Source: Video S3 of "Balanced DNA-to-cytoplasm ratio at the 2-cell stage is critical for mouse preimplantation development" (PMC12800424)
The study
The authors make parthenogenetic mouse embryos (CB6F1 oocytes activated with strontium, no sperm) with different ploidy and cell size, and follow their divisions and development in culture. Hap are normal-sized haploids; Dip are diploids of similar size, made by blocking second polar body extrusion with cytochalasin B.

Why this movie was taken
To look at the contractile ring in blastomeres of 2-cell embryos during the second mitosis. Oocytes were injected with mRNA for histone H2B-mRFP1 (chromosomes, cyan) and EGFP-Anillin C-terminal fragment (contractile ring marker, yellow in merged, grey alone). Each cell is shown as a merged and an anillin-only view. Printed labels: left, two Hap cells, "cytokinesis failure", Anillin (+) above and Anillin (-) below; right, Hap "ring formed" above and Dip "ring formed" below. Bright anillin aggregates can already be on the membrane from interphase. Spinning disk confocal, Z-projections. Clock 0.0 to 72.5 min, 2.5 min per frame; zero is probably anaphase onset, as in the matching figure. Scale bar probably 20 µm, as in that figure.

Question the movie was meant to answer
Where and when does anillin gather, and how do cell shape and chromosomes change, in each of the four cells?

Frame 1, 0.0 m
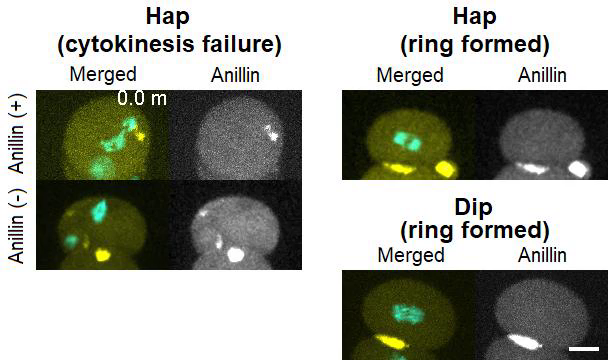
Each cell here is a blastomere of a 2-cell parthenogenetic mouse embryo entering its second mitosis. Normally the anaphase spindle, through its midzone and astral microtubules, activates RhoA in the cortex between the separating chromosomes. Actin, myosin II and the scaffold anillin then assemble into a ring that pinches the cell in two. The EGFP-anillin fragment reports where that cortex becomes active, and H2B-mRFP1 reports whether the chromosomes segregate. The comparison asks whether haploid cells that fail cytokinesis never recruit anillin, or recruit it but cannot organise or close a ring.

All four cells are at or near anaphase onset, before ring assembly. In the ring-forming Hap, the chromosomes have already parted into two compact masses; in Dip, they are a broad, striated mass, probably sister sets just being pulled apart. The Anillin (+) Hap has an irregular, drawn-out chromosome mass reaching toward the cortex, while the Anillin (-) Hap holds a single compact mass close to the cortex, away from its sister cell. Off-centre spindles could matter, but one projected view cannot establish that.

Anillin is diffuse in every cytoplasm, with no equatorial band. The bright deposits at cell contacts and cortex are probably interphase aggregates or leftovers from the first division, so only new cortical accumulation will count as a ring.

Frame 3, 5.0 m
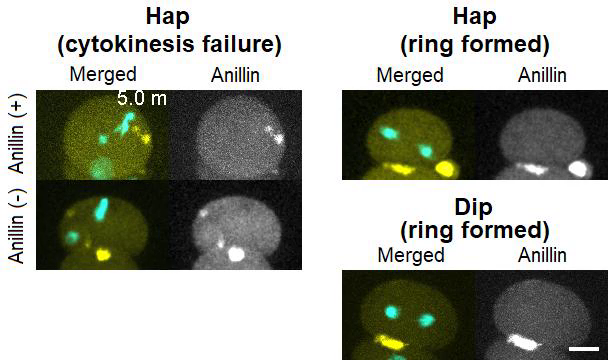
Anaphase pulls the sister chromatids apart before the cortex shows any response. In the ring-forming Hap and in Dip, two compact, similar-sized H2B masses move apart steadily, reaching roughly 25 µm if the bar is 20 µm. Dip's striated mass was therefore early anaphase, as suspected. Such distances probably reflect spindle elongation as well as chromosome-to-pole movement, leaving a wide midzone that could signal to the equatorial cortex.

The Anillin (+) Hap also segregates, but unevenly in this view: a small mass separates inward, while a longer, trailing one stays near the cortex. Lagging chromosomes or unequal segregation could explain this, as could a tilted projection. In the Anillin (-) Hap, chromatin narrows into a single rod beside the cortex without visibly splitting; the sister sets may be separating along the viewing axis, or failing to separate.

EGFP-anillin remains diffuse apart from the pre-existing deposits, and no cell furrows. So even the ring-forming cells have yet to concentrate anillin, and its absence does not yet mark failure.

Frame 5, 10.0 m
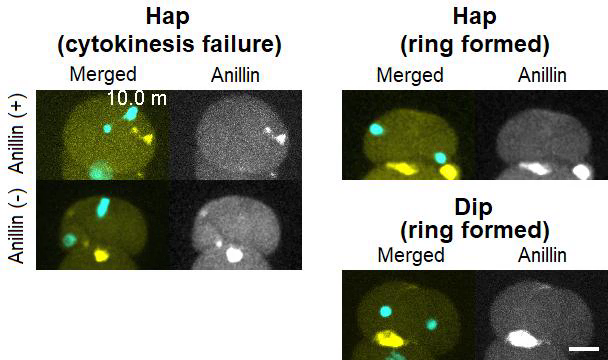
The Dip cell has begun to specify its division plane. EGFP-anillin first gathers as a faint patch at 7.5 min on the outer cortex, roughly midway between the separating chromosome sets, and by 10 min it is a short streak in a shallow dent. On the side facing the sister cell, fine specks at 7.5 min become a short tail reaching from the bright deposit toward the same plane. Anillin is thus probably arriving on both sides of the equator, as expected if the spindle activates RhoA all round, although only the outer side visibly furrows.

In the ring-forming Hap, chromatin masses move from roughly 27 to 47 µm apart, nearly reaching opposite cortices as the cell lengthens, consistent with strong spindle elongation. Its outline flattens, but any equatorial anillin is too faint to call a ring.

Neither failing Hap cell shows such elongation in projection. In Anillin (+), trailing chromatin draws into the larger mass, but the unequal masses stay about 20 µm apart. A barely detectable anillin patch appears by 10 min on its sister-cell side, more than 30 µm from the chromatin. In Anillin (-), the rod remains unsplit and the cortex gains no anillin.

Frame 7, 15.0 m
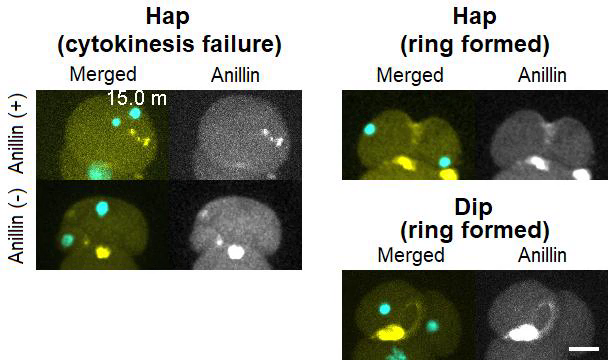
Both ring-forming cells are now constricting. In Dip, the cortical streak becomes a long curved anillin band by 12.5 min, running from the outer cleft to the sister-cell side, then a smaller loop between the chromosome sets by 15 min. We are probably seeing a tilted ring tightening, part of it hidden by the bright deposit. The ring-forming Hap follows about 5 min later: anillin gathers in a shallow outer dent at 12.5 min, then concentrates at the tip of a deep cleft. Ingression leads from the free surface, while the chromatin masses reach about 55 µm apart.

The failing Haps show no furrow. In Anillin (+), the masses round up and end only about 14 µm apart in projection, so any midzone signal may be small and off-centre. A short anillin streak is now clear along the sister-cell side. It appears at 12.5 min, when Hap's ring also begins, and stands out about as weakly against the cytoplasm. It lies about 33–35 µm from the chromatin, however, and does not strengthen by 15 min, so recruitment may be on time but misplaced; the sister's cortex could also carry it. In Anillin (-), the rod shortens into one round mass without new cortical anillin; separation along the viewing axis remains possible.

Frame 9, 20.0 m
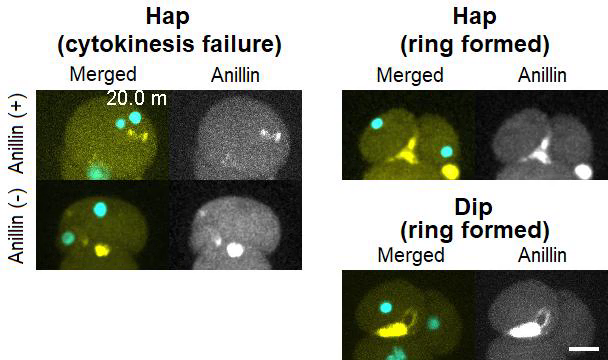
The two ring-forming cells are closing their contractile rings, and both close toward the sister cell. In the Hap, anillin compacts into a bright spot deep in the cleft by 17.5 min. By 20 min it is a short streak joined to the deposit at the sister-cell contact, with two rounded daughters on either side. The outer cortex has evidently travelled most of the way, probably because contact holds the inner side back. The chromatin masses drift back to about 50 µm apart, so spindle elongation has probably ended.

In Dip, the tilted loop shrinks and brightens, as expected if ring components concentrate while the circumference falls. Its opening remains visible, so Dip started first but the Hap has caught up.

In the Anillin (+) Hap, the masses instead close to about 10 µm, which suggests separation is not being maintained. The streak near the sister cell breaks into a small branched patch and shifts about 10 µm along the contact, while its contrast barely changes as the Hap ring's grows several-fold. Anillin there is probably not being drawn into a tightening band. Anillin (-) shows neither new cortical anillin nor a furrow.

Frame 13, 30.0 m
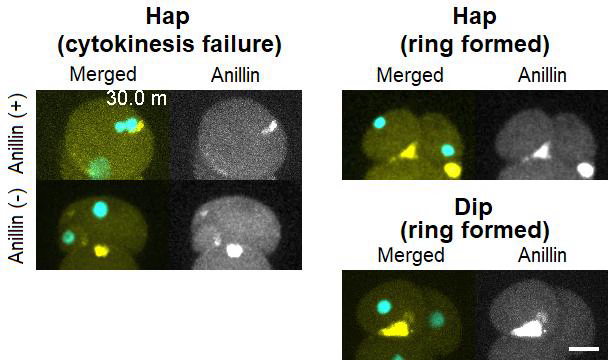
Both ring-forming cells finish constricting, and the ring appears to collapse into a remnant. In the Hap, the anillin streak is drawn into the deposit at the sister-cell contact by about 25 min, leaving two daughters with chromatin held about 49 µm apart. In Dip, the loop's opening narrows and disappears, leaving a faint patch by 30 min; anillin is probably leaving as the ring disassembles. Complete membrane separation cannot be judged here.

In the Anillin (+) Hap, the chromatin masses drift together until they touch in projection by about 25 min, as if no spindle or membrane keeps them apart. The anillin deposit beside them, which I had set aside as pre-existing, gathers from separate spots into one short, bright streak against the larger mass and nearby cortex. That could be local contractile activity or merely clumping aggregates. The branched patch near the sister cell grows into a two-armed, dotted figure that peaks at 25 min. It then straightens into a line along the contact and weakens by 30 min without furrowing. Anillin is thus present during the period when the other cells cut themselves in two, but forms no closing ring.

Anillin (-) is essentially unchanged: one chromatin mass, no furrow.

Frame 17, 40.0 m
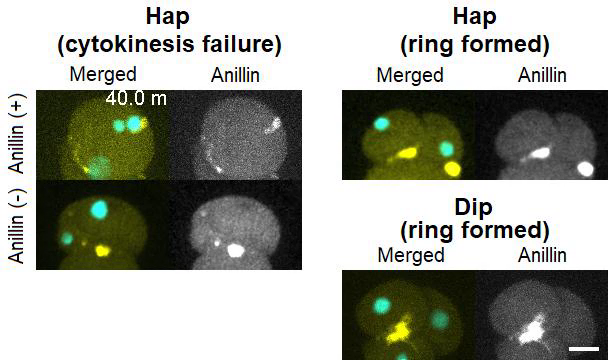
The ring-forming cells have left mitosis and appear to be rebuilding interphase nuclei. Their H2B masses become slightly larger and dimmer, most clearly in Dip, as expected when chromatin decondenses. The daughters stay apart, about 47 µm between chromatin masses in Hap and 40 µm in Dip. The contact deposits change shape as the cells settle together; Dip's now extends up between the daughters, probably merging with the ring remnant.

Dip's sister cell is probably dividing in its turn. A fine anillin arc appears along it from 35 min, and the ragged chromosome cluster seen in that cell at about 15–22.5 min has become a small, compact mass, as expected after anaphase.

In the Anillin (+) Hap, two unequal, rounded masses remain side by side without fusing, and the larger one grows, suggesting separate nuclei forming in one cytoplasm. The line near the sister cell almost vanishes at 32.5 min, then returns in the same region from 35 min and becomes a brighter, dotted cortical line by 40 min. This second gathering is late and still far from the chromatin, and which cell's cortex carries it is unclear. The cell flattens there, but no cleavage furrow forms.

Anillin (-) retains one mass, slightly enlarged, with no new cortical band.

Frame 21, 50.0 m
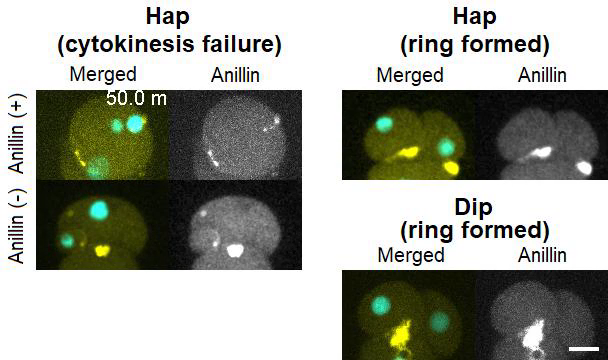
The divided cells continue into interphase, while the failed Haps keep all their chromatin in an undivided cytoplasm. In the ring-forming Hap and in Dip, nuclei keep expanding, their H2B signal dims and they stay roughly 40–45 µm apart, so division has held.

Dip's sister cell now appears to be dividing: the fine anillin arc curls into a loop by 45 min and is a smaller ring against the contact deposit by 50 min. This strengthens the idea that the arc was its own contractile ring, tightening with the usual lag between sister blastomeres.

In the Anillin (+) Hap, the line near the sister cell breaks into short, bright segments, and the deposit beside the larger nucleus thins into scattered spots. The cell rounds without furrowing, so anillin probably clusters without a continuous contractile band. Its two unequal nuclei remain separate.

Anillin (-) keeps one large nucleus. A faint anillin outline appears around a small body at its side, perhaps a polar body, not at an equator.

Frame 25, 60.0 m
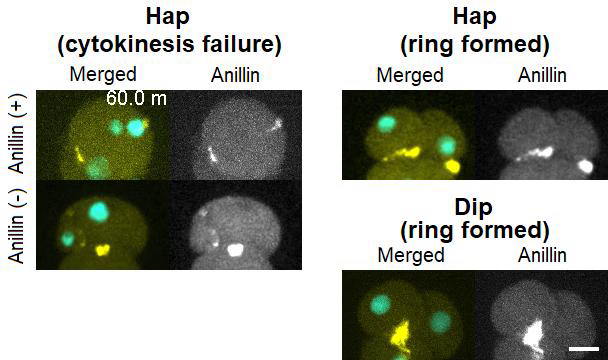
The failed Haps have now settled into interphase undivided. An hour after probable anaphase onset, a furrow is unlikely, because in animal cells the cortex usually responds to the spindle only briefly around anaphase.

In the Anillin (+) Hap, the bright segments near the sister cell rejoin into a line, then a short, thick streak by 60 min. It neither curves into a ring nor indents the cell. A large, dim nucleus beside it, probably the sister's, looks like interphase, so the streak is unlikely to be that cell's contractile ring. Clustered cortical anillin without organised contraction fits better. The two unequal nuclei remain separate.

Anillin (-) still holds one nucleus and gains no cortical band; the outline around the possible polar body stays faint.

Dip's sister, by contrast, closes its loop within minutes, leaving a short streak by 60 min, probably a ring remnant. The daughters of both ring-forming cells stay divided, their nuclei still 40–45 µm apart, while Hap's contact deposit stretches along the contact between cells.

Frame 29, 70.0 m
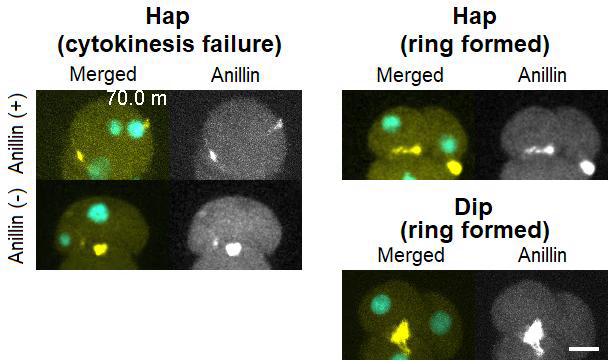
All four cells keep the outcome they reached earlier. In the Anillin (+) Hap, the streak near the sister cell compacts into a shorter, bright spot without losing signal, ring or furrow still absent, and the deposit beside the larger nucleus remains as a thin strand. Cortical anillin there has clustered rather than dispersed, although the cell is long past the division window. Its two unequal nuclei stay about 14 µm apart in one cytoplasm. This cell is probably binucleate, having recruited anillin without building a closing ring.

Anillin (-) keeps a single, slightly lumpy nucleus. The faint outline around the small neighbouring body fades; that body carries its own H2B signal, which supports a polar body. If the chromosomes replicated and were never partitioned, both failed cells would have doubled their haploid DNA content, but H2B brightness here cannot prove it.

The divided Hap and Dip hold their daughter nuclei about 41 µm apart. Hap's contact deposit loses its thin tail, and the short streak at Dip's sister merges into the main deposit, consistent with ring remnants being absorbed. In the Hap's sister cell, a bright, pointed H2B mass comes into view from 62.5 min. It looks like condensed chromosomes, so the sister is probably in its own mitosis, more than an hour behind.

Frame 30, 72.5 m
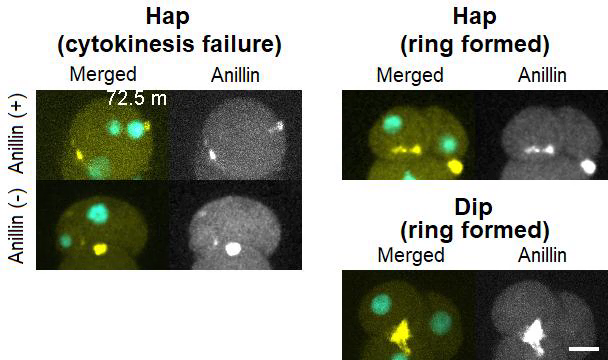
No cell changes its fate in this last interval, so the outcomes look stable. The divided Hap and Dip keep their nuclei about 41 µm apart in separate daughters, and Hap's contact deposit merely thins into two clumps. The Anillin (+) Hap keeps two unequal nuclei in one cytoplasm, with its short cortical spot and the deposit beside the larger nucleus barely altered. Anillin (-) keeps one nucleus and no cortical band.

Taken together, the ring-forming cells drove their chromatin far apart and then gathered anillin between the two sets within about 7.5–12.5 min. In the failed Haps, chromatin never separated widely in projection. Anillin either stayed off the cortex, or gathered at about the usual time (10–12.5 min) but more than 30 µm from the chromosomes, faded, and returned from 35 min.

The study's separate tubulin movie shows similar chromosome outcomes: a haploid cell with a monopolar-like spindle ends with one nucleus, and one with an asymmetric spindle ends with a large and a small chromatin mass. Such spindles may have failed to focus RhoA on the equatorial cortex here too. Neither spindle nor RhoA is labelled, however, and single examples cannot establish cause.

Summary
During anaphase, a blastomere normally uses the spindle to tell the cortex where to build a contractile ring, so the cut falls between the separated chromosomes. The ring-forming Hap and Dip follow this order. Their chromatin sets are well apart by 5 min. Anillin then gathers on the cortex between them, from 7.5 min in Dip and 12.5 min in Hap, and the furrows are deep by 15 min. Dip's anillin loop closes by about 30 min, and Hap's streak joins the contact deposit by about 25 min. From 40 min the nuclei enlarge and dim, as expected on return to interphase, and they stay about 41 µm apart at the end (if the bar is 20 µm).

The failed Haps never separate their chromatin widely in projection. In Anillin (+), two unequal masses approach, touch by about 25 min and form separate nuclei in one cytoplasm. In Anillin (-), one mass near the outer cortex becomes one nucleus. Neither cell furrows. Weak or misplaced midzone or astral signalling to the cortex is a plausible cause, but neither spindle nor RhoA is labelled. In human haploid parthenotes at the first division, those that stayed round showed no evident RhoA accumulation (PMC5484709).

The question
The movie answers this partly. It is clear for the ring-forming cells: anillin concentrates between the chromosome sets, and the cells lengthen, cleave and keep two nuclei (7.5–30 min). Anillin (-) gains no equatorial anillin and keeps its shape throughout. Anillin (+) is less clear. A streak near the sister cell appears at 10–12.5 min, about when rings form elsewhere, peaks at 25 min, nearly vanishes at 32.5 min, and returns brighter from 35 min as a line that compacts. A deposit beside the chromatin, present from the start, also condenses by 30 min. Neither becomes a ring, and which of them earned the label is uncertain. Projections hide tilted rings and separation in depth, old aggregates confuse new recruitment, and one cell per outcome shows neither frequency nor cause.

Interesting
1. Anillin (-) shows no visible chromosome separation, ending with one nucleus (0–72.5 min). Its failure may begin with segregation, or with sister sets rejoining, rather than at the cortex. A haploid cell with a monopolar-like spindle in the study's tubulin movie ends the same way. Confidence is moderate, because separation may lie along the viewing axis. Three-dimensional tracking with kinetochore and tubulin markers would test this.

2. Anillin (+) forms two unequal nuclei, the larger near the cortex. A haploid cell with an asymmetric spindle in the tubulin movie also ends with unequal masses, the larger near the cortex. Unequal segregation could leave both nuclei aneuploid within one cell. The size difference is clear, but its meaning is uncertain, since nuclear volume is not DNA content. Chromosome counting or single-nucleus sequencing would test it.

3. Anillin gathers near the sister cell in Anillin (+) twice: first at 10–30 min, at roughly normal timing but more than 30 µm from the chromatin, and again from 35 min, after the nuclei start to form. The cortex may have responded on time in the wrong place, then clustered anillin without spindle control; contact-associated clustering or the sister's cortex could also explain it. Confidence in the timing is fairly good, but low for the cause. A RhoA activity sensor with a membrane marker, and separated blastomeres, would distinguish these.

